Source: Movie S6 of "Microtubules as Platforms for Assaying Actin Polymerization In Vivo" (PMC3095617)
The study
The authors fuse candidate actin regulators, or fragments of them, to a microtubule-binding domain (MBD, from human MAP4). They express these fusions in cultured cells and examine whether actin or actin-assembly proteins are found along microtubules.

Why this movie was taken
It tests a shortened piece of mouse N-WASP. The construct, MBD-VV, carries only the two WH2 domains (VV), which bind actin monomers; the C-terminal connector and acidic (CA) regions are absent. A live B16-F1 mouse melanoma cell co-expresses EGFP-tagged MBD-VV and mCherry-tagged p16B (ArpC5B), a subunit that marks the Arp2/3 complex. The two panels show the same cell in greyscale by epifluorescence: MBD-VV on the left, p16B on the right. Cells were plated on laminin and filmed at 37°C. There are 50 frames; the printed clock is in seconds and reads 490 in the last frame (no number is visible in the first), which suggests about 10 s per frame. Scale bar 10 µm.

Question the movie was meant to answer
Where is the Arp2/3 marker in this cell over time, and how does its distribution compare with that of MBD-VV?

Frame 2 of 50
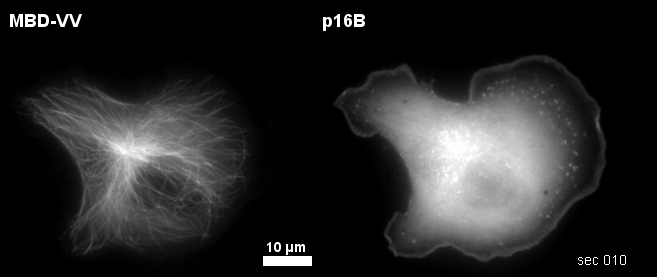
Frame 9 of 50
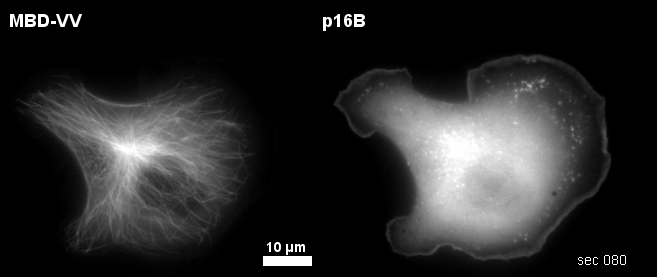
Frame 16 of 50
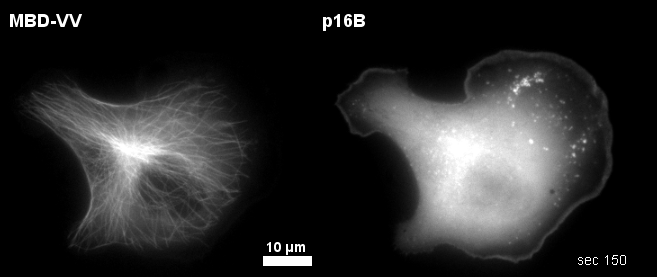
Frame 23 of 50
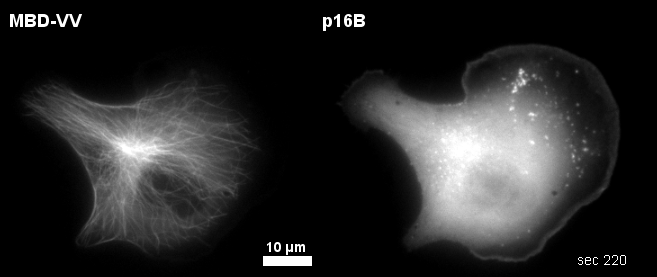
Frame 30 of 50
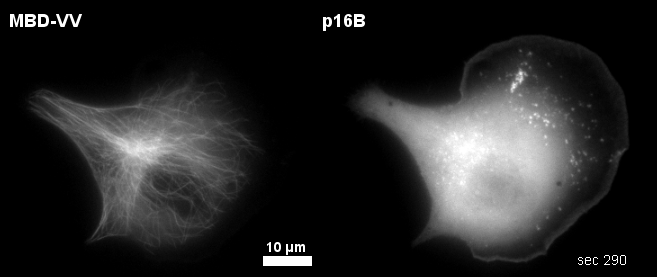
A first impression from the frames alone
One isolated Arp2/3 site grows, holds its place for about two minutes and fades, unlike a typical endocytic event. Seen: a small spot is visible by about 90 s, becomes one of the brightest and largest puncta at about 120-190 s, shrinks from about 210 s and is no longer recognisable by about 250 s. It hardly moves in the fixed close-up, while the rear edge draws in and the front advances. Because it stands alone, its lifetime can be read without the ambiguity of the crowded clusters. Established: Arp2/3 bursts at single clathrin-coated sites usually last tens of seconds, and vesicles on microtubules usually move. Inference: a long-lived site fixed relative to the substrate fits a ventral structure such as an invadopodium- or podosome-like actin core, or a flat clathrin lattice. The notes do not consider the invadopodium or podosome reading. A tethered endosome, or repeated firing at one spot, remains possible.

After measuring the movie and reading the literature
A long-lasting Arp2/3 spot, but not unique
One bright dot of an actin-building complex in one moving melanoma cell appeared, stayed nearly in place for about two and a half minutes and vanished, but a few other dots in the same cell lasted as long, so it looks like the slow end of a common behaviour, and this movie cannot tell what it is.

What the dot is was not tested: this movie has no clathrin, Tks5 or endosome marker, no z-information and a 10 s interval. Only its time course and position can be measured, for one punctum in one cell.

The dot is real. It stands at (531,141), over the front slope of the cell body. With a locally fitted background it rises out of noise at 80-90 s, reaches a plateau by about 130 s and is gone by about 250 s. It shifts about 0.33 µm net while the front moves 2.4 µm and the rear 1.0 µm. Attachment to the substrate is inferred; there is no fiducial.

Two details need trimming. The plateau is clipped at the display maximum, so its height and flatness cannot be interpreted. And the dot does not shrink steadily from 210 s: it dips, partly recovers and disappears within about 20 s, leaving a faint remnant displaced a few pixels. Its outline changes too. Several neighbouring events could hide below the resolution.

It is not unique in its cell: 4 of 36 isolated complete front tracks lasted at least 15 frames, and 3 of these 4 ended within about 2 px of their start. With a second detector, 14 of 103 lasted at least 10 frames, against 1 of 127 with shuffled frames. Long tracks also occur with MBD alone (9 of 193, shuffled 1 of 183), MBD-cortactin (25 of 296, 0 of 196) and, weakly, its N-terminal fragment (3 of 94, 1 of 91). Against this reading: the first detector found none of 15 frames or more in those three movies; the fraction is higher in the MBD-VV cell; the excess here disappears in a 30-frame cut at the highest threshold; and control tracks moved more. With one cell per movie, a difference between cells is neither shown nor excluded.

A long, stationary life argues against a single textbook pit of about 60 s, but consecutive pits at one place and slower sites are known (PMC2731173). A flat plaque fits the lifetime, yet Arp2/3 there peaks at the end, and flat lattices are about 1% of coated structures in B16F1 cells (PMC9576739). A podosome- or invadopodium-like core has no positive support here beyond duration and position. A tethered endosome remains open. I favour a slow or renewed trafficking-site patch, at about 50%.

The paper shows such puncta (Figs S1, S2, 5) and calls antibody-stained spots 'vesicular structures'; the passages read do not discuss lifetimes. This is one measured example of a known kind, of low interest. Fast, unsaturated TIRF with clathrin, Tks5 and an endosome marker would decide its identity.

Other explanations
1. Tethered endosome or macropinosome with WASH/Arp2/3, about 25%. For: it lies over the thick body, and widefield gives no height. Against: little travel for 150 s, and it appears and fades in place. The aligned position holds a dense microtubule array, so microtubule contact cannot be tested.
2. Podosome- or invadopodium-like actin core, about 12%. For: position fixed relative to the moving edges, minutes-long life. Against: no ring or dark core seen, barely resolved; the MBD-VV/actin movie S5 shows scattered actin dots but nothing clearly podosomal. Degradation and Tks5 untested.
3. Flat clathrin plaque, about 10%. For: plaques last 271±141 s and pits 62-64 s in Swiss 3T3 cells. Against: Arp2/3 there stays low and peaks at uncoating, unlike the long plateau here; flat lattices are about 1% of coated structures in B16F1.
4. Focus, bleaching or chance overlap of several puncta, about 3%. Against: rise over 4-5 frames, isolated site, continuous fit. Shuffled frames gave an isolated track of 15 frames or more in 1 of 15 shuffled runs of a check (main, first 30 frames, highest threshold), so chance linking is low but not nil.

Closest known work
Nearest: PMC2731173 (opened, passages). Same: stationary surface sites lasting minutes with Arp2/3, and consecutive pits at one place. Differs: clathrin-marked, Swiss 3T3 cells, Arp2/3 peaks only at the end. Left as new: only one measured p16B time course in a B16-F1 cell.
PMC9576739 (opened, passages): Arp2/3-dependent networks at coated structures in cells including B16F1, about 1% of them flat there; electron microscopy, no Arp2/3 lifetimes for B16F1 in the passages read.
PMC5511353 (opened, passages): N-WASP and Arp2/3 control plaques; other cells, clathrin-based.
PMC3062526 (not opened, search result): protein timing at clathrin sites.
PMC3380866 (not opened, search result): WASH domains on endosomes, relevant to rival 1.

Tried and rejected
A MAD-normalised detector found 0 of 63 (S4), 0 of 151 (S10) and 0 of 1 (S12) isolated tracks of 15 frames or more, against 4 of 36 here, which looked specific to this cell. It found only about 1 punctum per frame in S12 where dozens are visible, so its zero is void for S12; that is a reason for doubt, not proof, for S4 and S10. The local-contrast detector (middle threshold) gave such tracks in all: 6 of 103 here, 2 of 193, 7 of 296, 1 of 94. The fraction is still higher here (14 of 103 at 10 frames or more, against 9 of 193, 25 of 296, 3 of 94). Movie lengths differ (50, 30, 60, 29 frames); cut to 30 frames, this movie gives 5 of 59 (shuffled 2 of 77), and at the highest threshold 4 of 46 against 4 of 54 shuffled, so no excess. A real difference between cells is neither shown nor excluded.
Long tracks in S4 and S10 moved more (median net about 0.8-1.25 µm) than this punctum (0.33 µm) and were not checked one by one by eye. Real and shuffled medians are alike (3-4 frames against 2-3), so medians say little.
A median-ring background exaggerated the dip at f21-22; a plane fit removed most of it. Whole-cell tracking links neighbours in crowds and was not used for lifetimes. Microtubule contact could not be resolved.

